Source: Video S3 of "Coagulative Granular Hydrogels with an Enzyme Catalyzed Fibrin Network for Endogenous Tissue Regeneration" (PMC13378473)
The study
The authors make injectable hydrogels from packed gelatin methacryloyl (GelMA) microgels, some carrying the clotting enzyme thrombin on their surface, and test how cells and tissues respond to them.

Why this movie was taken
It is live imaging from the zebrafish part of the study. Microgels under 100 µm across were injected close to the pericardial cavity of Tg(fli1:EGFP) larvae at 2 days post-fertilization. Green is EGFP in vascular endothelial cells; orange is rhodamine-tagged microgels. Larvae were anesthetized, embedded on their side in agarose and imaged with a 10X objective on a ZEISS Celldiscoverer 7. Single panel. The methods give one image every 20 min over 24 h and say the supplementary videos were cropped 'between 7–8 hpi' (hours post-injection); the exact span of this file is unclear and no clock is printed. Scale bar 100 µm. It is not stated whether these microgels carry thrombin or are the plain control.

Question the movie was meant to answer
What do the green endothelial cells do over time, near the microgels and elsewhere in the field?

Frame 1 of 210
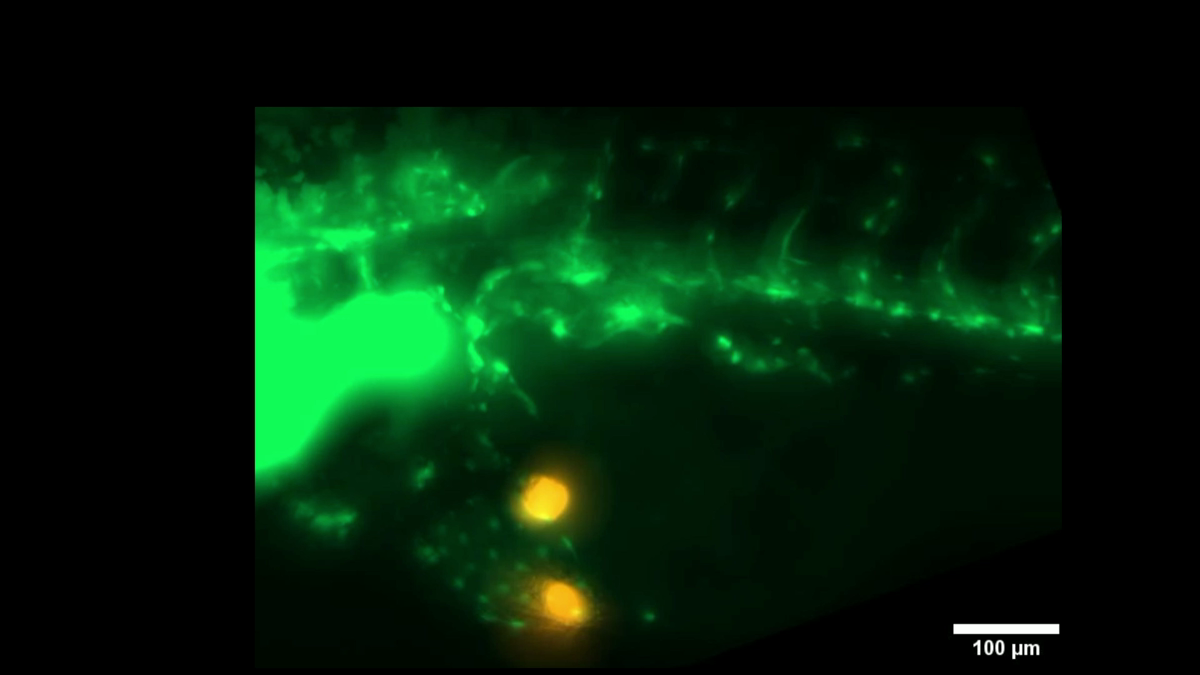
This is the vasculature of a zebrafish larva two to three days old, in which the fli1 promoter drives EGFP in endothelial cells. At this age the axial vessels carry blood along the trunk, intersegmental vessels climb between the somites, and the subintestinal plexus spreads over the yolk. Endothelial cells build such vessels by sending out filopodia, migrating, dividing and joining into tubes. VEGF guides much of this, while the subintestinal vein moves ventrally as a BMP-dependent collective (PMC4689221). The experiment places GelMA microgels beside this growing network and asks whether endothelial cells approach them. Gelatin offers integrin- and protease-sensitive sites, and thrombin, if present, could form fibrin or activate endothelial PAR receptors.

The trunk network is already laid out: a beaded axial line gives rise to faint intersegmental vessels, and a short chain of cells at the upper yolk margin is probably subintestinal. Behind the saturated anterior mass, which may include neural crest-derived pharyngeal tissue that also expresses fli1, a branched strand extends toward the yolk. Two microgels, roughly 40–45 µm across, lie in the dark yolk–pericardial region. About twenty small EGFP-positive spots are already spread through this region, mostly on the head side of both gels. They could be blood-lineage cells, but this is where endothelial cells of the common cardinal vein coat the sinus venosus by 48 hpf (PMC2685470), so a pre-existing venous sheet is likely. Their presence alone does not demonstrate recruitment.

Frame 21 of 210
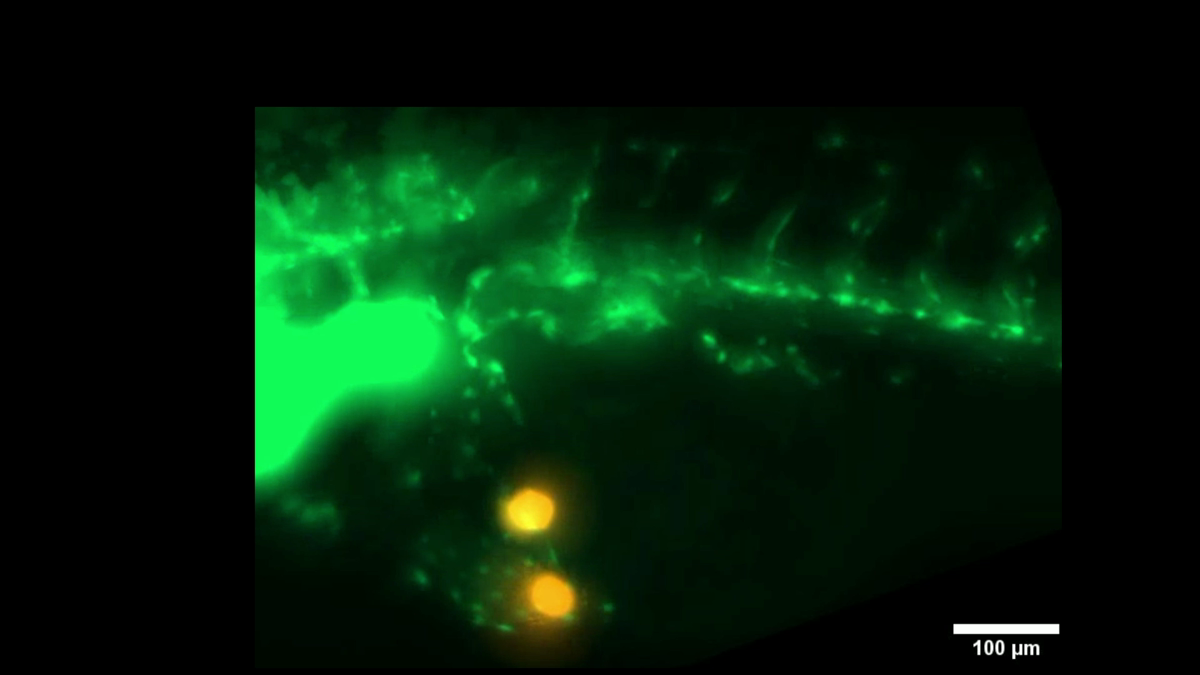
The fli1-positive cells near the microgels are rearranging, while the trunk vessels mostly drift about 10 µm headward with the larva and show no clear new sprout. The movie advances in steps, so this interval spans only about three images, probably 40 minutes at the stated rate. Behind the anterior mass, the strand swings more steeply ventrally and its thin terminal process becomes beaded; small bodies were already lying beneath it. This could reflect endothelial cells migrating or remodelling junctions, or separate fli1-positive cells coming into focus; the strand's tip is no nearer the upper microgel.

An isolated cell on the yolk side of the lower microgel moves from about 84 to 56 µm from its centre, if it is the same cell. That pace suits a motile single cell, possibly of blood lineage, better than a lumenized vessel. The microgels themselves draw about 15 µm closer together, so they are not firmly anchored. The lower one is also carried about 12 µm headward, toward the field of spots, so more spots lie near it without having crawled there.

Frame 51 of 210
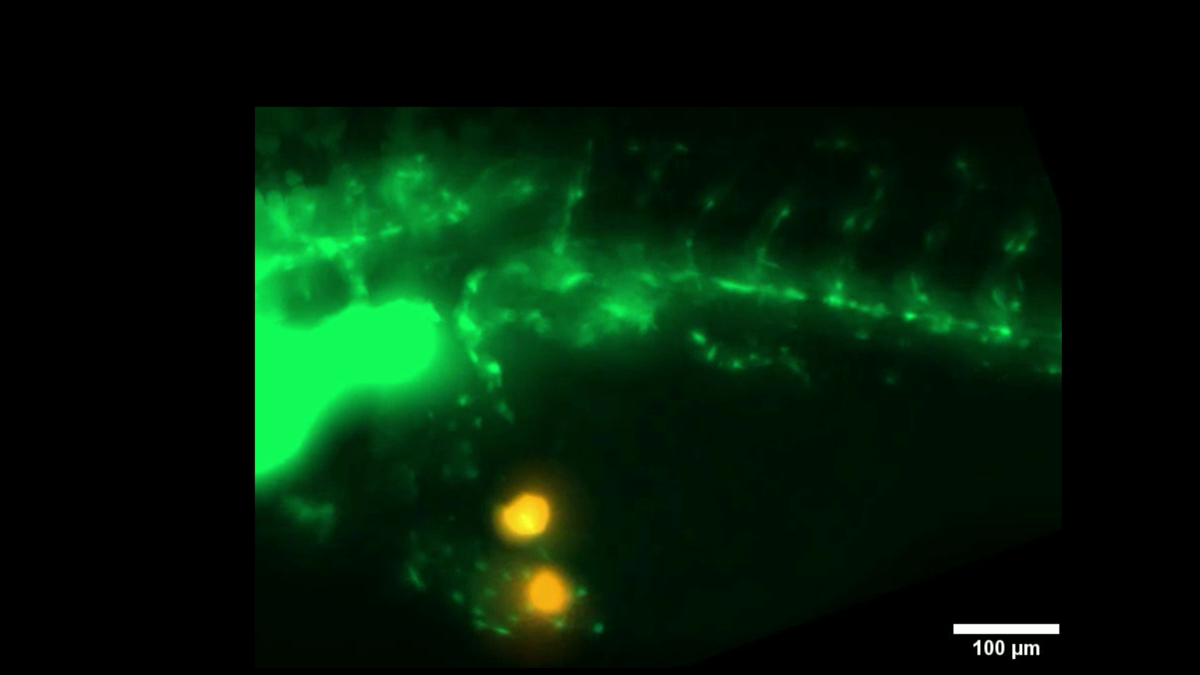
At least one motile fli1-positive cell has reached the edge of the lower microgel and stayed there. The isolated cell on its yolk side closes from about 56 to 38 µm from the microgel's centre within one imaging step, likely 20 minutes, then settles at about 33 µm for the remaining steps. Moving and then stopping suggests contact or adhesion, though cell and gel may lie at different depths. A second cell appears about 60 µm away at the last step, from outside the plane or along the yolk surface. On the head side, a rounded cell stretches into a spindle, as crawling cells do, without clearly nearing the gel.

A thin fli1-positive process between the microgels grows more distinct, then shortens and fades as the gels draw about 10 µm closer. It could be a cell extension, but nothing shows that it pulls them. The upper microgel begins to show a shallow notch on its head-side upper edge, the first sign that its outline is changing.

The strand behind the anterior mass gains no ground on the upper microgel, and trunk vessels mainly drift headward. Any response so far therefore involves individual cells, not vessel sprouting.

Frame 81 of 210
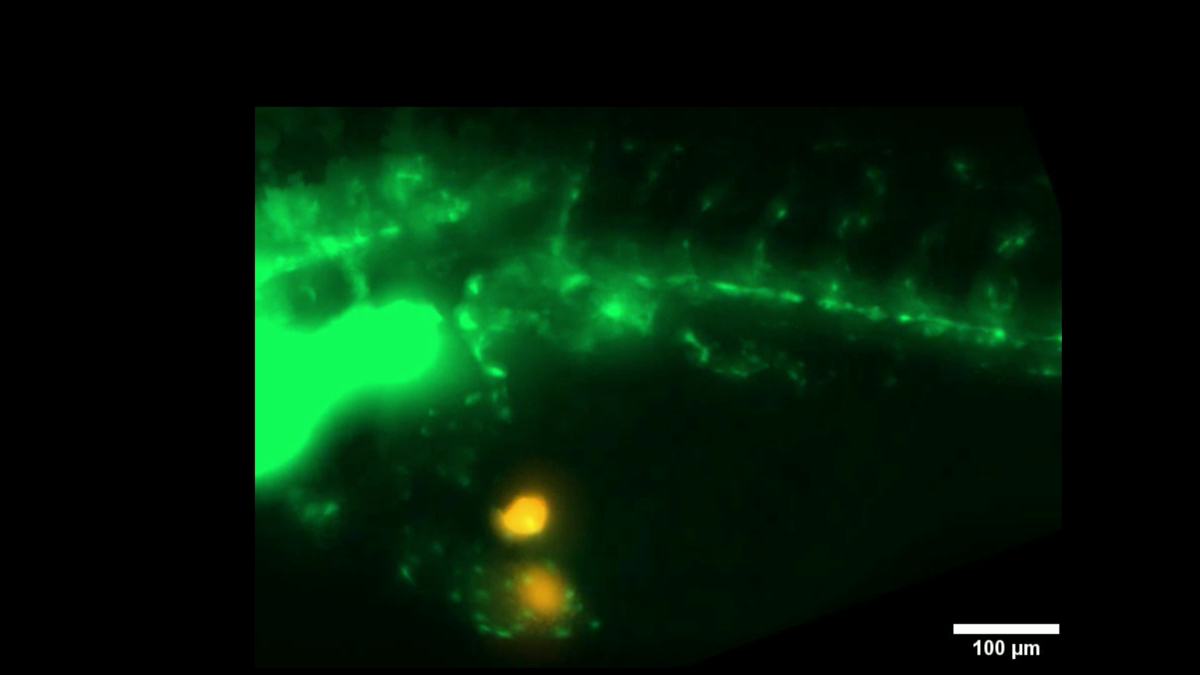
Extra small fli1-positive spots show along the yolk-side rim and upper edge of the lower microgel, but the cells around it are not clearly more numerous. The total in the surrounding field stays at about 17–20 and the number within roughly 75 µm does not rise. The new spots lie mainly where the gel's glow lay before: this microgel dims and blurs while nearby cells stay sharp, so it has probably shifted in depth and uncovered them. Gel degradation is possible but not shown. The cell that arrived earlier appears to remain at the rim, slightly more ventral, consistent with adhesion to gelatin. The cell about 60 µm away on the yolk side comes little closer, so attraction is not uniform. The upper microgel gains no clear cell coat, but its notch deepens and its bright area shrinks by about a tenth. The two gels stop converging.

Behind the anterior mass, a rounded cell in the strand lengthens into a spindle and a small body beneath it elongates, suggesting endothelial remodelling, but the tip does not advance. The subintestinal chain becomes more mesh-like, perhaps normal plexus remodelling; the fading intersegmental vessels more likely reflect focus or bleaching than regression.

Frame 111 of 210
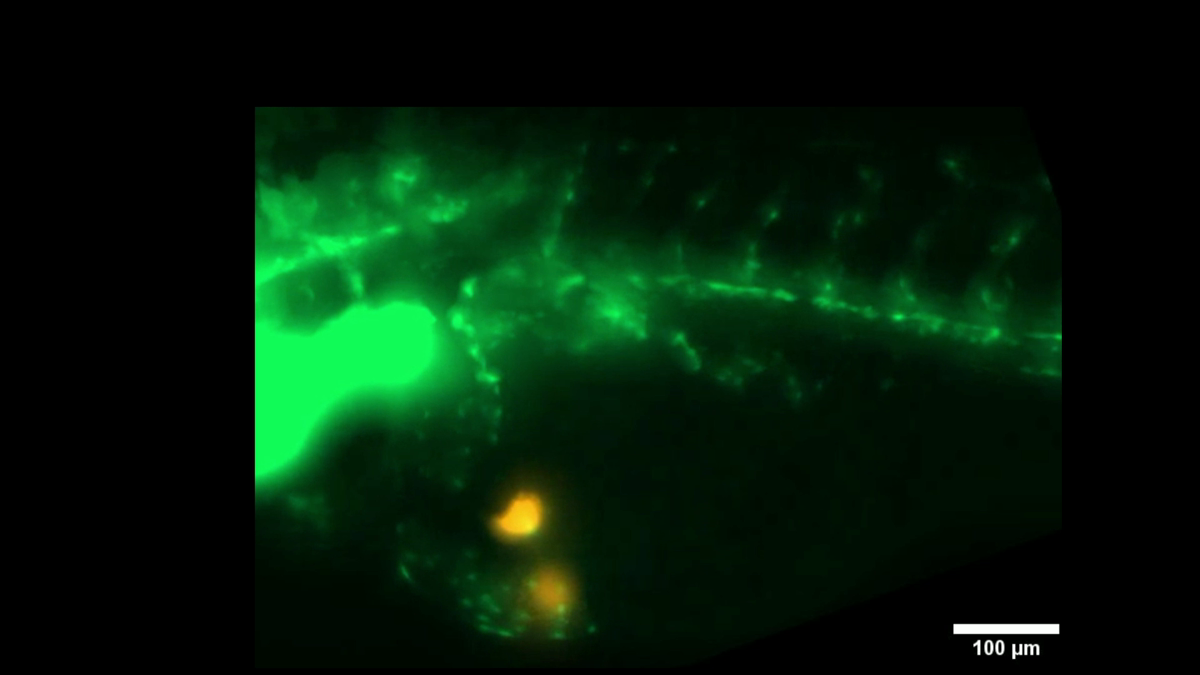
The strand behind the anterior mass now continues ventrally as a loose file of fli1-positive bodies. Two bodies below its bright elbow fall into line, a third appears beneath them and ends about 15–20 µm farther ventrally than the earlier lowest body. This is the first apparent gain toward the upper microgel, though roughly 75 µm to its centre remains. The bodies could be endothelial cells migrating in file or parts of one thin vessel coming into focus. The route along the yolk–pericardial border also fits normal remodelling, probably of the common cardinal vein, without a gel signal.

Around the lower microgel, cells on its head side resolve into short, elongated bodies, but the first cell to reach its yolk-side rim is no longer distinct. That cell either left, moved in depth or joined its neighbours, which weakens the case for lasting adhesion. The gel dims further and shifts several micrometres yolkward, while the outlying yolk-side cell barely moves, so cells and gel are not clearly moving as one unit. The upper gel remains uncoated, and its notch deepens as it loses about 15% of its rhodamine signal.

The intersegmental vessels stay in place but do not regain their earlier contrast, as expected of bleaching or defocus without regression; the subintestinal chain's head end becomes more rod-like.

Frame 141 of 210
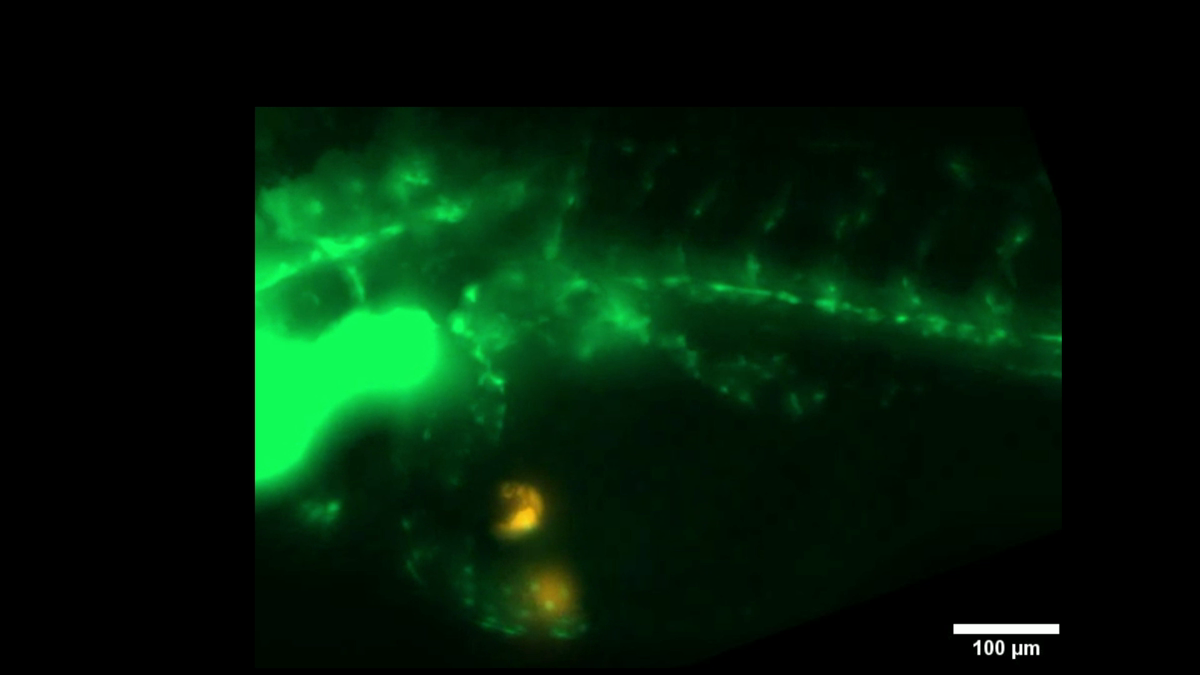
The upper microgel is losing its compact, uniform appearance and about a third of its rhodamine signal, the steepest loss so far. The notch on its head-side upper edge opens step by step into a mottled region, leaving a bright crescent on the ventral side. Trunk EGFP barely dims meanwhile. Local erosion or uptake could do this, since gelatin is sensitive to matrix metalloproteinases and unlabelled macrophages or neutrophils could be involved. A gel turning or leaving the focal plane could look similar. No clear fli1-positive cell lies in the notch, so endothelial cells are not evidently responsible.

Behind the anterior mass, a second short row of bodies appears beside the ventral file, as expected if a narrow vessel's two walls or a small mesh are resolving. The tip does not advance, weakening the earlier suggestion of growth toward the gel.

Cells persist along the lower gel's ventral rim, and the outlying yolk-side cell edges several micrometres closer.

Far from both gels, the subintestinal chain opens into a broader mesh whose edge descends roughly 10 µm over the yolk, consistent with normal angiogenesis.

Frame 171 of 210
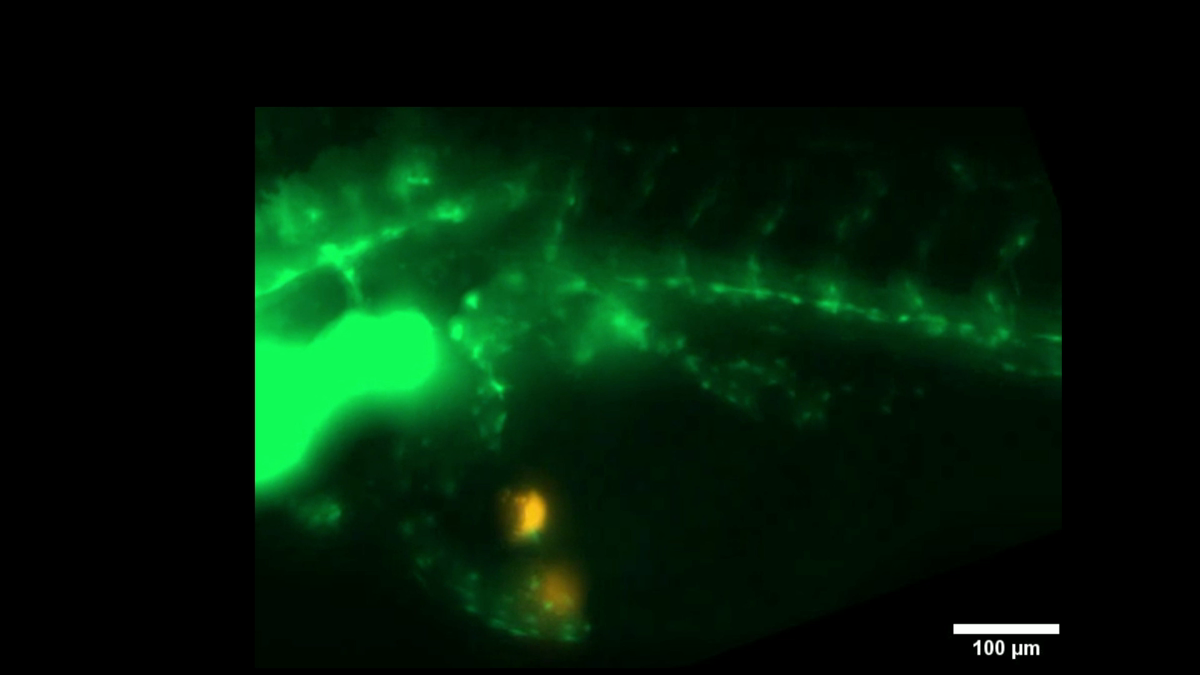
The upper microgel now has a small fli1-positive body at its ventral edge, where none was evident before. It appears about two-thirds of the way through the interval and stays, so a cell may have arrived and adhered, or may lie at another depth and have been uncovered as the gel changed shape. The gel itself turns from a crescent into a compact yolk-side piece, with small rhodamine-bearing bits on its head side that then fade. Its total rhodamine signal hardly changes meanwhile, so this step looks more like turning, refocusing or rearrangement than further loss of gelatin.

Behind the anterior mass, the two rows of bodies meet ventrally in a small loop, as expected of a narrow mesh or the walls of a lumenizing vessel. Its tip and the strand's elbow both descend about 7 µm, so the structure is carried down and does not extend.

Around the lower gel, the cells line an arc that continues headward well beyond it, and the formerly outlying yolk-side cell now forms the arc's opposite end. The spots are no more numerous than at the start, but the space above the arc has cleared. They may therefore belong to a yolk–pericardial vein whose broad sheet is narrowing or folding, so the earlier "gathering" need not be gel-directed. The distant subintestinal mesh also keeps broadening without a gel nearby.

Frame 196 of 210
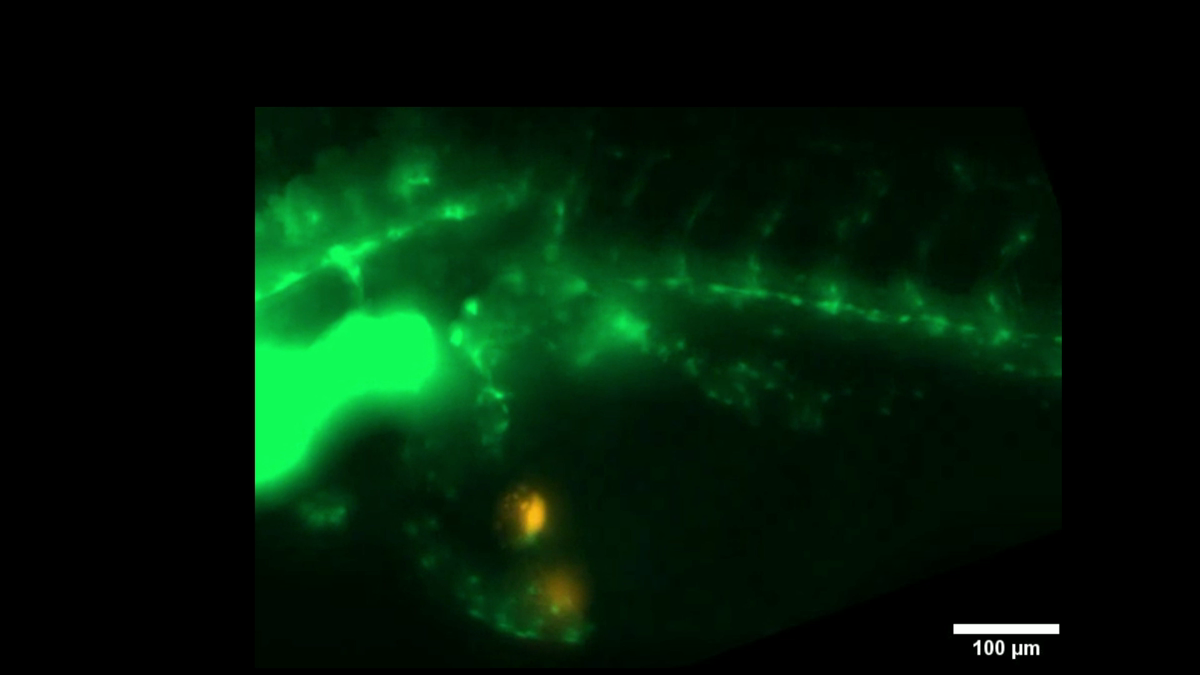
The strand behind the anterior mass is being remodelled and carried down, not extended. Its two rows of fli1-positive bodies now bound an oval loop, roughly 25 µm wide and 55–60 µm long below the elbow, with a dark centre. The elbow and the loop's tip both slide about 7 µm ventrally while the segment feeding them thins. Endothelial cells are probably spreading around a small mesh or a widening lumen as surrounding tissue carries it down; no sprout reaches the upper microgel.

That gel's compact piece narrows further and loses about a fifth of its rhodamine signal, while its head side again shows distinct rhodamine-bearing specks. Their return means the earlier fading of the specks was partly focus, not complete loss. Separate specks still suit fragmentation, or gelatin taken up by unlabelled phagocytes, but neither is proven. The fli1-positive body at its ventral edge stays, supporting a lasting association, though not direct contact.

Cells around the lower gel keep their arc, with a nearly continuous ventral edge and no clear new arrivals. The distant subintestinal mesh changes little.

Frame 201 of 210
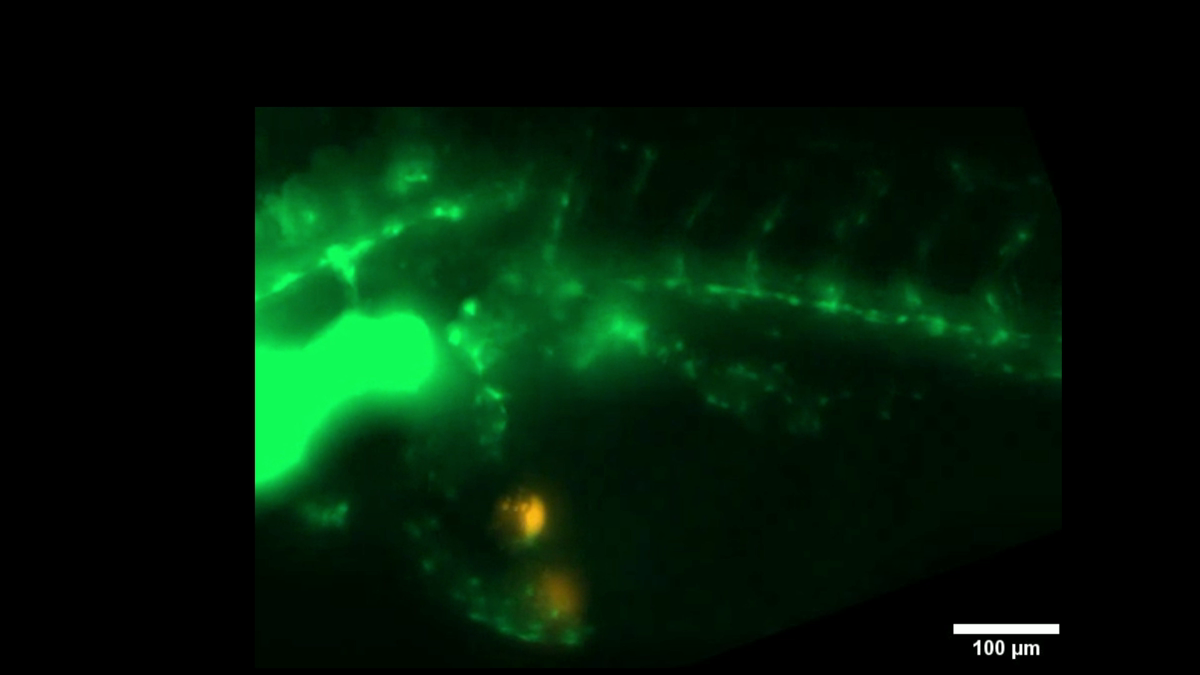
The strand behind the anterior mass changes where its feeding segment meets the loop. In a single imaging step, the thin fli1-positive link is replaced by a dim gap, with a bright tip above it and a short, rod-like elbow below. Endothelial cells may be sliding apart or thinning the connection, as occurs when vessels prune or rearrange junctions. However, the nearby anterior intersegmental vessels sharpen in the same step, so a small focus change could hide an intact link. The loop keeps its shape and its tip does not advance toward the upper microgel.

That gel's rhodamine-bearing specks stand out more clearly beside the compact piece, which fits fragments or phagocytosed gelatin but may also reflect focus. The fli1-positive body at its ventral edge persists. The arc around the lower gel and the subintestinal mesh show no clear new growth or arrivals.

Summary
In this larva, fli1-positive endothelium keeps remodelling around a trunk network already laid out at the start, while two gelatin microgels lie near the yolk–pericardial border. The movie holds 21 images, each shown for ten frames. At the stated 20 min per image it lasts about 6.7 h, though no clock confirms this.

Within roughly 1.7 h (frame 51), a fli1-positive cell moves to the lower microgel's edge, and the gels move closer together; by frame 111 that cell is no longer distinct. By frames 81–171 (about 2.7–5.7 h), the spots already present resolve into an arc beneath that gel, extending headward beyond it. The gel meanwhile dims and blurs, probably from a depth change.

The strand behind the anterior mass becomes a descending file by about 3.7 h (frame 111), then a small loop by 5.7–6.5 h. The upper gel is notched by frame 51 and mottled from about 4 h. By the end it has lost about 60% of its rhodamine signal, against about 25% of trunk EGFP signal, and a fli1-positive body appears at its edge by about 5.3 h (frame 161). Far from both gels, the subintestinal chain opens into a mesh whose edge descends about 35 µm over the yolk. This resembles its normal loop-forming, BMP-dependent ventral migration (PMC4689221, PMC4401649).

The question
Partly answered. Near the lower microgel, fli1-positive spots do not become more numerous: about 20 lie in the field at the start and 17 at the end. They rearrange from a broad scatter into an arc (frames 51, 111, 171, 201). One fli1-positive body stays at the upper gel's edge (frames 161–201). The strand descends and loops, but no sprout visibly reaches a gel.

Elsewhere, the subintestinal plexus broadens, while trunk vessels mainly drift, dim slowly and change focus. Recruitment by the gels is not shown. Cells were near the lower gel at frame 1, the arc extends beyond it, and gel-free regions also remodel. Cell identities across steps are uncertain, depth is unresolved, and the movie has neither a gel-free larva nor a stated thrombin condition.

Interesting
1. The cells beneath the lower gel form an arc extending headward, probably common cardinal vein or sinus venosus endothelium, which normally coats this region by 48 hpf (PMC2685470). The gel may simply rest against it. In another injected larva (Video S2), two files of cells descend from the trunk toward the gels along the same route. Moderate confidence. Test with confocal stacks, a blood-flow tracer and gel-free or inert-bead siblings.

2. The upper gel erodes from a notch into a mottled side with rhodamine-bearing specks (frames 51–201). Its signal falls faster than bleaching of EGFP would suggest, and the gel in Video S2 also becomes notched, so rotation alone is less likely. Proteolysis or phagocyte uptake is possible; macrophages fuse into giant cells beside sutures implanted in zebrafish (PMC6899018). Focus could still contribute. Moderate confidence in gel loss, low in its cause. Test with mpeg1 or mpx reporters, a metalloproteinase inhibitor and volumetric imaging of gel volume.

3. The strand's loop forms and is carried ventrally as its feeding link dims (frames 171–201). This may be lumen opening with pruning, or the two walls of the cardinal vein seen edge-on, or pectoral fin vasculature. Low confidence, because the link could be out of focus. Test with junction and nuclear reporters, a flow tracer and faster confocal imaging, with and without gels.

